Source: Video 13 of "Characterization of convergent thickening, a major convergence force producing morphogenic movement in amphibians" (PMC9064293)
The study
The authors cut tissues from Xenopus laevis embryos around the start of gastrulation and measure their shape changes, mechanical properties and forces, comparing the marginal zone around the blastopore with the animal cap.

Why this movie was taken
It shows 'wonton' explants, aggregates of deep cells wrapped in an excess of superficial epithelium, resting under normal gravity. Such explants were left to settle, later fixed and cut in half, and their profiles used to estimate the tension between deep tissue and epithelium. Left: deep dorsal marginal zone (DMZ) tissue. Right: deep animal cap (AC) tissue. The upper part of the frame is a side view parallel to the explants' long axis; the lower part is an out-of-focus top-down view of the same two explants. Greyscale light imaging, with no fluorescent marker shown. The movie begins roughly 1 h before gastrulation onset; 3 min per frame, about 2 h in total, with a clock time printed at left. Scale bar 500 µm.

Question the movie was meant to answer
How does the shape of each wrapped explant behave over time, and does it depend on the deep tissue inside?

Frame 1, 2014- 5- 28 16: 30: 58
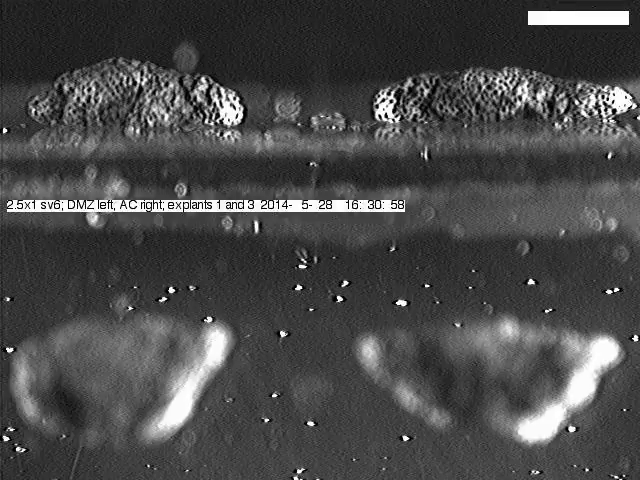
Each explant is a packet of loosely packed deep cells, from dorsal marginal zone (DMZ) on the left and animal cap (AC) on the right, wrapped in more superficial epithelium than is needed to cover it. In the embryo, cadherin adhesion and cortical actomyosin give such tissues a liquid-like surface tension. Deep cells rearrange to minimise exposed surface, while the epithelium seals the outside and adheres to them from its basal side. Here gravity flattens the packet and tension at the deep-epithelial boundary should round it up. Because the epithelium is in excess, its own stretch should contribute little, so the resting profile can report that boundary tension and whether it differs with the deep tissue inside.

About an hour before gastrulation onset, neither packet has reached a smooth, drop-like shape. Both sheets are cobbled with epithelial cells and creased, with lobes at the ends, as expected for slack covering over a freshly assembled core. The DMZ explant is already a somewhat taller dome, roughly 330 µm high and just over 1 mm long; the AC explant is lower and longer, with a tapered end. From above, both outlines are still angular, probably reflecting how they were cut and folded. This starting difference may therefore come from assembly or size rather than tension; their later relaxation must separate these.

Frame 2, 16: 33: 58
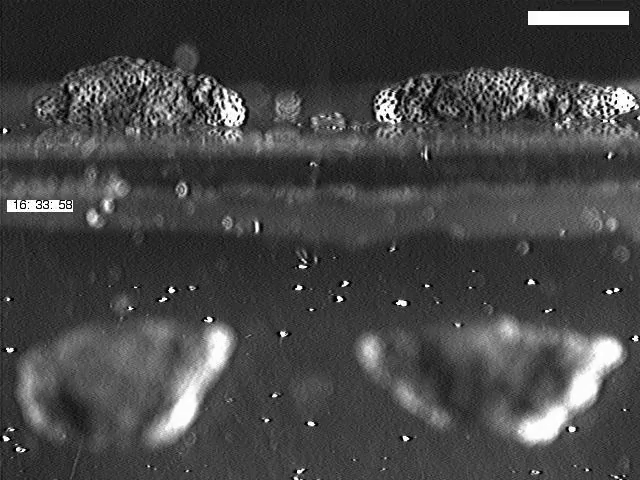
The DMZ explant may already be starting to pull itself together, while the AC explant has barely moved. In three minutes the DMZ end farther from the AC explant draws in by about 40 µm and its opposite end advances by 10-15 µm, so the packet both shifts and shortens by roughly 25-30 µm, only a few percent of its length. The overhead outline shows the same inward move and slight drift, but its angular shape persists and the dome gains almost no height.

The retracting end is a narrow lobe, where strong curvature lets a given tension drive tissue inward most effectively. Deep cells probably begin to rearrange there as the slack epithelium is gathered in, although settling or unfolding of the packet could also contribute. The AC explant keeps its creases and tapered end, which could mean weaker tension, slower flow or a different starting fold; one interval cannot tell these apart.

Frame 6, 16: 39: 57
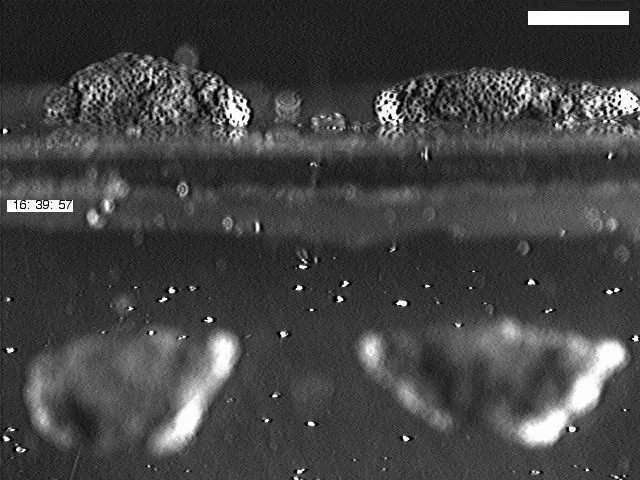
The DMZ packet is still compacting slowly, but over these six minutes it mostly moves as a whole. Its outer lobe draws in by roughly 45 µm while the end facing the AC explant advances about 25 µm, leaving a net shortening of only about 20 µm. Most of that advance comes in the second half. The overhead outline shifts sideways too, with opposite edges moving the same way. The epithelium therefore seems only weakly anchored to the dish, so uneven relaxation of the folded packet could slide or roll it, although passive drift is possible.

The dome rises by about 15-20 µm, as expected if deep cells are being pulled from the ends into the centre against gravity; rolling could also raise the profile. The lobe remains creased off from the dome, so this slack sheet has not been smoothed in.

The AC explant moves slightly but keeps its length, height and angular outline, so a resting tension difference still cannot be inferred.

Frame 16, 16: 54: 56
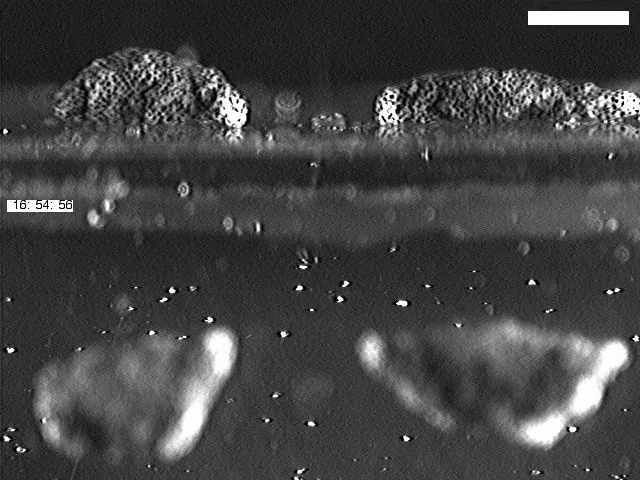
The DMZ packet keeps compacting, now with both ends moving inward, while it still slides or rolls across its long axis. Over these 15 minutes the outer lobe draws in by about 45 µm and the end facing the AC explant by roughly 10-15 µm, so the packet shortens by nearly 60 µm while its crest rises by about 25 µm. Per minute this is already slower than the previous interval. Opposed movement of the ends cannot be drift, and gravity alone would flatten the packet, so tension at the deep-epithelial boundary is the likelier driver, with deep cells probably exchanging neighbours as they flow inward. From above, however, the two long edges both shift by about 25-50 µm in the same direction. Some rolling may therefore contribute to the rise in profile.

The notch between the outer lobe and the dome flattens in outline as slack epithelium is drawn up, but a dark crease still marks the fold.

The slow, continuous change is what viscous tissue would show. The AC explant barely changes in height or overall outline and keeps its lobed far end, so the two packets are diverging, though neither has clearly reached a resting shape.

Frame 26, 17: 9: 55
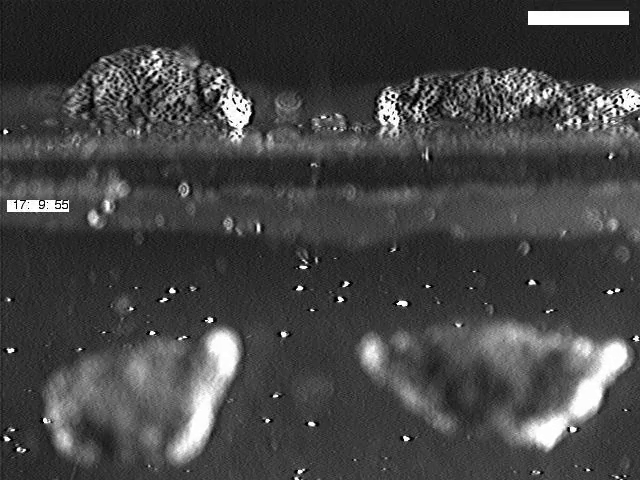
The DMZ packet is still contracting, and it is also creeping toward the AC explant again. Its outer end draws in steadily by about 45-50 µm while the opposite end advances roughly 20-25 µm, and the overhead outline shows the same shift, plus about 20 µm more across the long axis. The net shortening is only about 25-35 µm, roughly half that of the previous interval, and the crest rises by only about 10 µm. Tension at the deep-epithelial boundary probably keeps pulling tissue inward, but a taller core is harder to lift against gravity. The deep cells may also be rearranging slowly.

Creases still separate both end lobes from the dome, most sharply beside the AC-facing lobe, so the slack epithelium remains folded even where the outer flank now looks smooth in outline.

The AC packet hardly changes in length, height or overhead outline. The divergence persists, but the AC packet's lingering lobes and angles suggest slow or stalled relaxation rather than a clear equilibrium.

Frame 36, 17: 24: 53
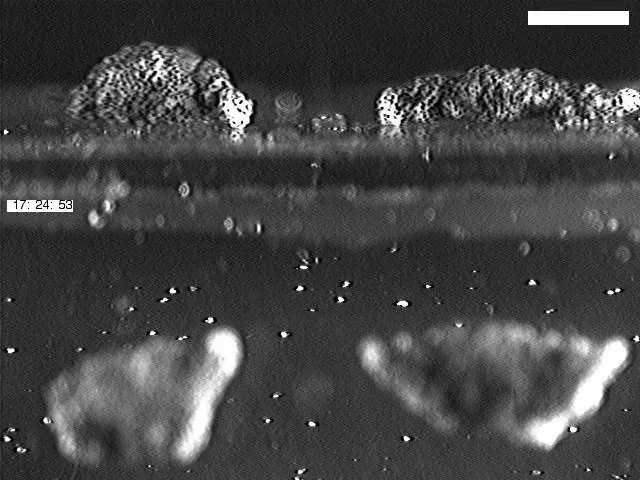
The DMZ packet is still rounding up, but more slowly, and its sideways creep has nearly stopped. Its outer end draws in by only about 15-20 µm while the end facing the AC explant stays almost in place, and the crest rises by roughly 15 µm. Shortening with a rising dome again fits tension at the deep-epithelial boundary lifting tissue against gravity. The slowing could mean those loads are nearing balance, or that viscous rearrangement of the deep cells and the remaining folds now limit the pace.

The dome's outer flank looks smoother and its crease fainter, so some slack epithelium may be gathering into the main contour. The crease beside the AC-facing lobe persists, so this is not yet a simple drop.

The AC packet keeps its low, elongated profile and angular outline, though its upper edge looks slightly more scalloped, perhaps from small buckles in slack epithelium. Lower boundary tension could explain this lack of rounding, but stalled unfolding remains possible.

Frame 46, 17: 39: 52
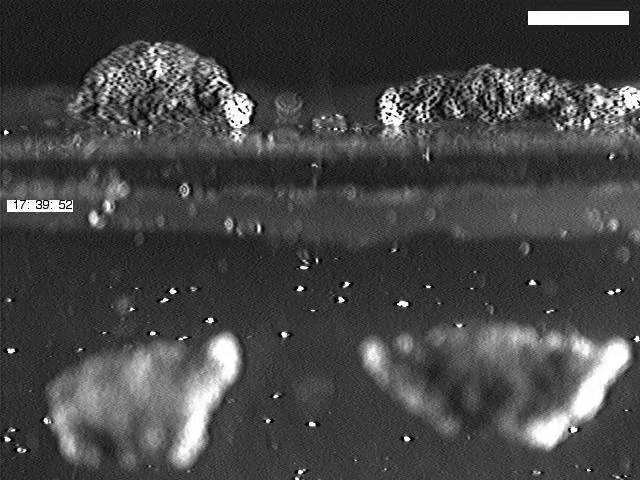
The DMZ packet has nearly stopped shortening, and its remaining change is mainly smoothing. Both ends stay within about 10 µm of their earlier positions and the crest rises by no more than that, so boundary tension may now be close to balancing gravity, although slow deep-cell flow could look the same over 15 minutes.

On the shoulder facing the AC explant, the notch that set off a secondary bulge fades, so the dome now runs more evenly down to a compact end lobe. Deep cells probably fill this shoulder as slack epithelium is taken into the main contour. However, the overhead outline shifts about 25 µm across the long axis, its opposite edges moving the same way, so a slight roll could also have turned the fold out of profile. The remaining lobe means the packet is still not a simple drop.

The AC packet stays low, long and scalloped. Its persistent difference fits weaker boundary tension, but its unresolved folds still allow stalled relaxation.

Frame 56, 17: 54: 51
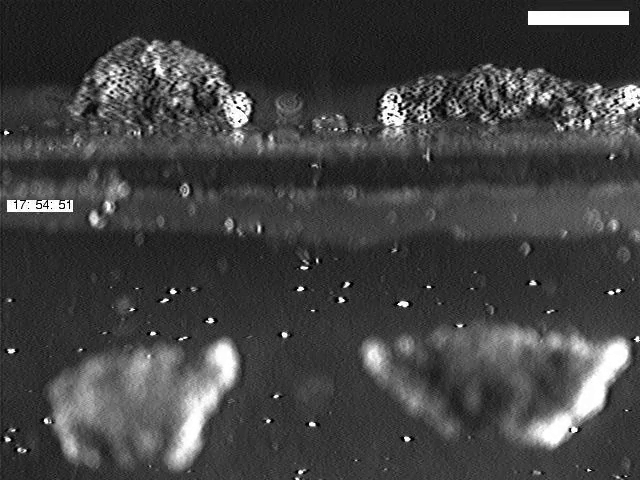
The DMZ packet keeps almost the same length but is still reshaping, and its covering now folds over the top of the dome. Both ends hold to within about 10-15 µm, while the crest rises by roughly 15 µm and its peak shifts away from the AC explant. A shallow furrow deepens beside that peak and splits the crest into two shoulders. The top becomes less symmetrical, so this is not simply further smoothing toward a drop. Slack epithelium is probably buckling there as the core narrows beneath it, although the side view softens a little and cannot show what the deep cells do under the fold.

From above, the outline again moves across its long axis, by up to about 25 µm at the edge that recedes most and about 10 µm at the opposite edge. The packet is probably rolling slightly while narrowing across that axis. Inward flow of deep cells could feed the rise, but a fold of slack epithelium turning into profile could also produce it.

The AC packet keeps its low height, lobes and angular outline. Weaker boundary tension still fits, but such persistent folds remain compatible with stalled relaxation.

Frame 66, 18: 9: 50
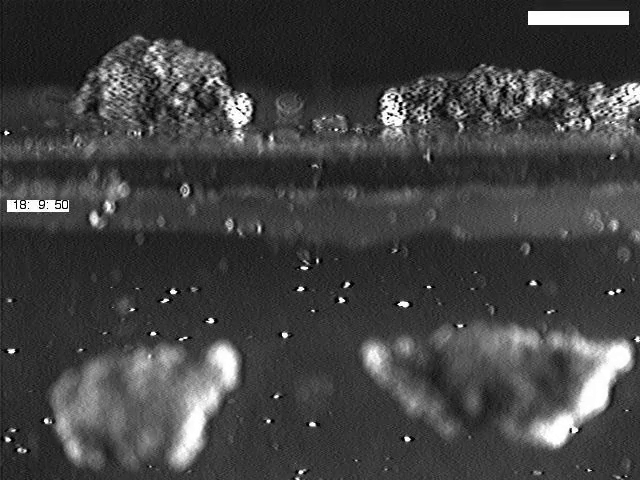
The DMZ packet is now close to a resting shape. Over 15 minutes its outer end draws in by only about 15 µm, the AC-facing end stays within a few micrometres, and the crest rises by less than 10 µm. The sideways shift seen from above has also nearly stopped, so the earlier rolling looks like a passing adjustment. Tension at the deep-epithelial boundary is probably near balance with gravity, though very slow deep-cell flow could look the same.

The flank facing the AC explant still steepens slightly above the end lobe, and the crease between them remains clear. The core may be rounding up against a fold of slack epithelium that it has not absorbed, so the DMZ packet is settling as a lopsided dome rather than a simple drop.

The AC packet remains low and long, with its far tip perhaps 15 µm farther out from above. It shows no rounding, which fits weaker boundary tension, but its persistent folds leave stalled relaxation possible.

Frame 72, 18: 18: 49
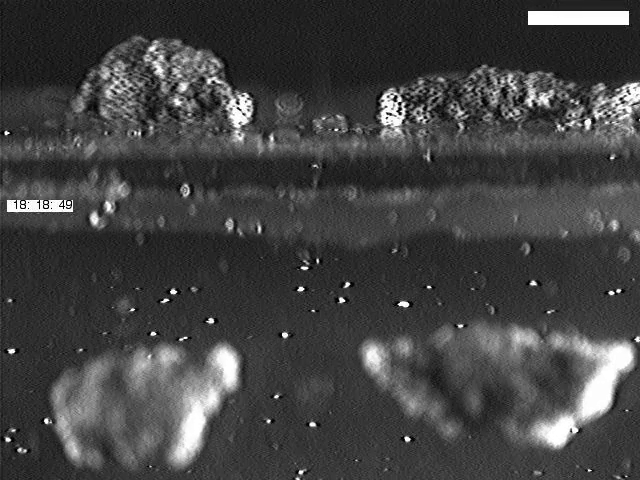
The DMZ packet holds its shape over these nine minutes, so boundary tension, gravity and whatever resistance the folds offer are now close to balance. Its crest and AC-facing end stay within a few micrometres, and the creases above the AC-facing lobe and beside the crest persist. The packet now stands roughly 450 µm high and 900 µm long, compared with about 330 µm and just over 1 mm at the start. Most of that compaction came in the first hour, and the slowdown is what a viscous tissue approaching rest should show.

The AC packet is still about 300 µm high and over 1.3 mm long. Seen from above, both tips may edge outward by up to 10 µm, close to the measuring limit; if real, this is slow spreading or unfolding, the opposite of rounding. The AC packet has not shortened at any stage, which fits weaker tension at its deep-epithelial boundary. Lack of rounding alone cannot separate weak tension from a packet whose folds have stalled, and a single pair with different starting shapes leaves both open.

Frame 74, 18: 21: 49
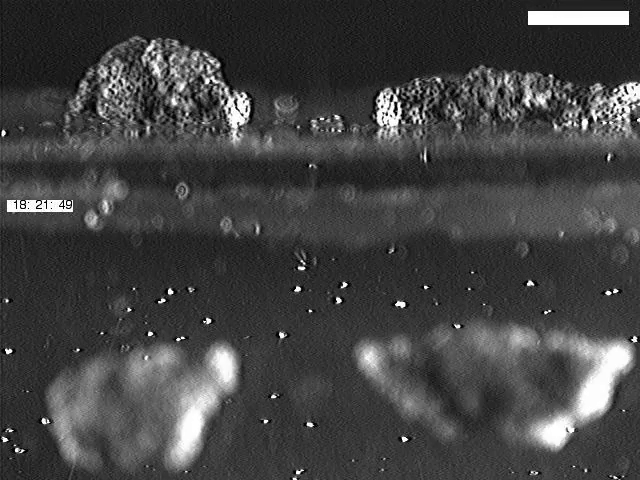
Neither packet measurably changes shape over these three minutes, which supports the reading that the DMZ packet is close to rest. Its crest height and AC-facing lobe hold, once a shift of the whole field is discounted. The foot of its outer flank looks more extended, but sharper side-view focus has simply brought out a thin edge, perhaps epithelium, that was already faintly there.

That focus also sharpens the furrow beside the DMZ crest, which can now be followed down the dome's face. The epithelium is probably still folded over the dome itself, not just at the end lobe, so boundary tension has gathered the core without fully smoothing its slack cover.

The AC packet stays low and lobed. Its near tip looks farther out from above, but the side profile does not lengthen and the overhead view is more defocused, so the slow spreading I suggested last time gains no firm support. Weaker boundary tension remains possible, as does stalled unfolding.

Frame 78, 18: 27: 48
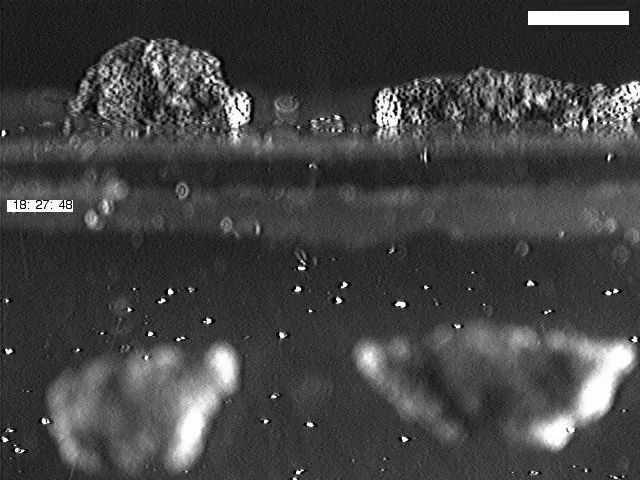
Both packets hold their shapes over these six minutes, so the DMZ explant looks close to rest, with tension at the deep-epithelial boundary roughly matched by gravity and by any resistance from the folded cover. Its crest, crest furrow, AC-facing lobe and ends stay within about 5-10 µm. The thin edge at the foot of its outer flank stays at the same distance, so nothing there suggests that epithelium is spreading over the dish.

The AC packet keeps its length, low height and angular overhead outline, with no clear further spreading. Its upper edge looks a little lower and smoother in places; small epithelial buckles may be relaxing, but the change is close to the measuring limit. By now intact sibling embryos should be about an hour into gastrulation, yet the AC packet has not begun to round up. That fits weaker boundary tension around AC deep cells, although persistent folds still leave stalled relaxation possible.

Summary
Each wonton is a core of deep cells in slack epithelium. Tissue tension should round the packet and gravity flattens it, so the resting profile can report tension at the deep-epithelial boundary. At 16:30 the DMZ packet was a creased dome just over 1 mm long and about 330 µm high. It shortened and rose from the start, fastest in the first ten minutes, and had lost most of its excess length by 17:24. Deep cells probably flowed inward, but they are hidden. From 17:39 to 17:54 it changed mainly by smoothing one shoulder, perhaps rolling, and folding at the crest. By 18:09-18:27 it was nearly static, about 900 µm long and 440-450 µm high, with an unabsorbed end lobe. The AC packet stayed low, near 280-300 µm, and angular throughout; only a local bump on its crest rose by about 25 µm. Its far end leaves the side view, so its length is known only from the out-of-focus overhead outline, about 1.35 mm at first and up to about 1.39 mm by 18:18. Slow spreading or unfolding is therefore possible.

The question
The movie answers partly. The shapes clearly diverge: the DMZ explant compacts into a taller dome and nearly stops (compare 16:30, 16:54, 17:39 and 18:09-18:27), while the AC explant stays flat. This fits higher tension at the DMZ deep-epithelial boundary, because greater tension supports a taller profile against gravity, the principle used to measure tissue surface tension in Xenopus gastrula explants (PMC12448319). AC deep cells are not simply unable to round up: in a companion movie from the same study, an uncovered AC aggregate, filmed from about 1 h after gastrulation onset, shortens from roughly 860 to 620 µm and rises from about 270 to 370 µm in two hours. The flat wonton may therefore reflect low tension where AC cells meet epithelium, or a folded cover that holds them back. But this movie shows one pair, and the explants differed in shape at the start. Folds remain in both, and the AC packet may be stalled rather than at equilibrium. It measures no tension, and dependence on deep tissue also requires comparable epithelium on both. The fixed, bisected profiles and replicates are needed.

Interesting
1. The DMZ packet compacts largely before the expected start of gastrulation. High boundary tension may already exist by then, rather than being switched on by it. I am fairly sure of the timing but not the cause; recovery from cutting could contribute. Wontons assembled at several earlier stages, with and without myosin inhibition, would test this.

2. The DMZ packet travels about 140 µm across its long axis, seen from above, while the AC packet moves about 30 µm. More than half of the DMZ movement comes by 16:54, while compaction is fastest. Uneven relaxation might roll it, or cells might crawl. The displacement is fairly certain, the mechanism is not. Labelled surface cells and non-adhesive dishes would separate these.

3. The DMZ core rounds up while its AC-facing lobe stays pinched off, and a furrow beside the crest becomes clear by 17:54 and persists. The lobe may be epithelium folded on itself, lacking deep cells, and the furrow may be slack sheet buckling as the core narrows. The lobe and furrow are clear; what lies under them is a guess. Lineage-labelled epithelium and sections would show it.

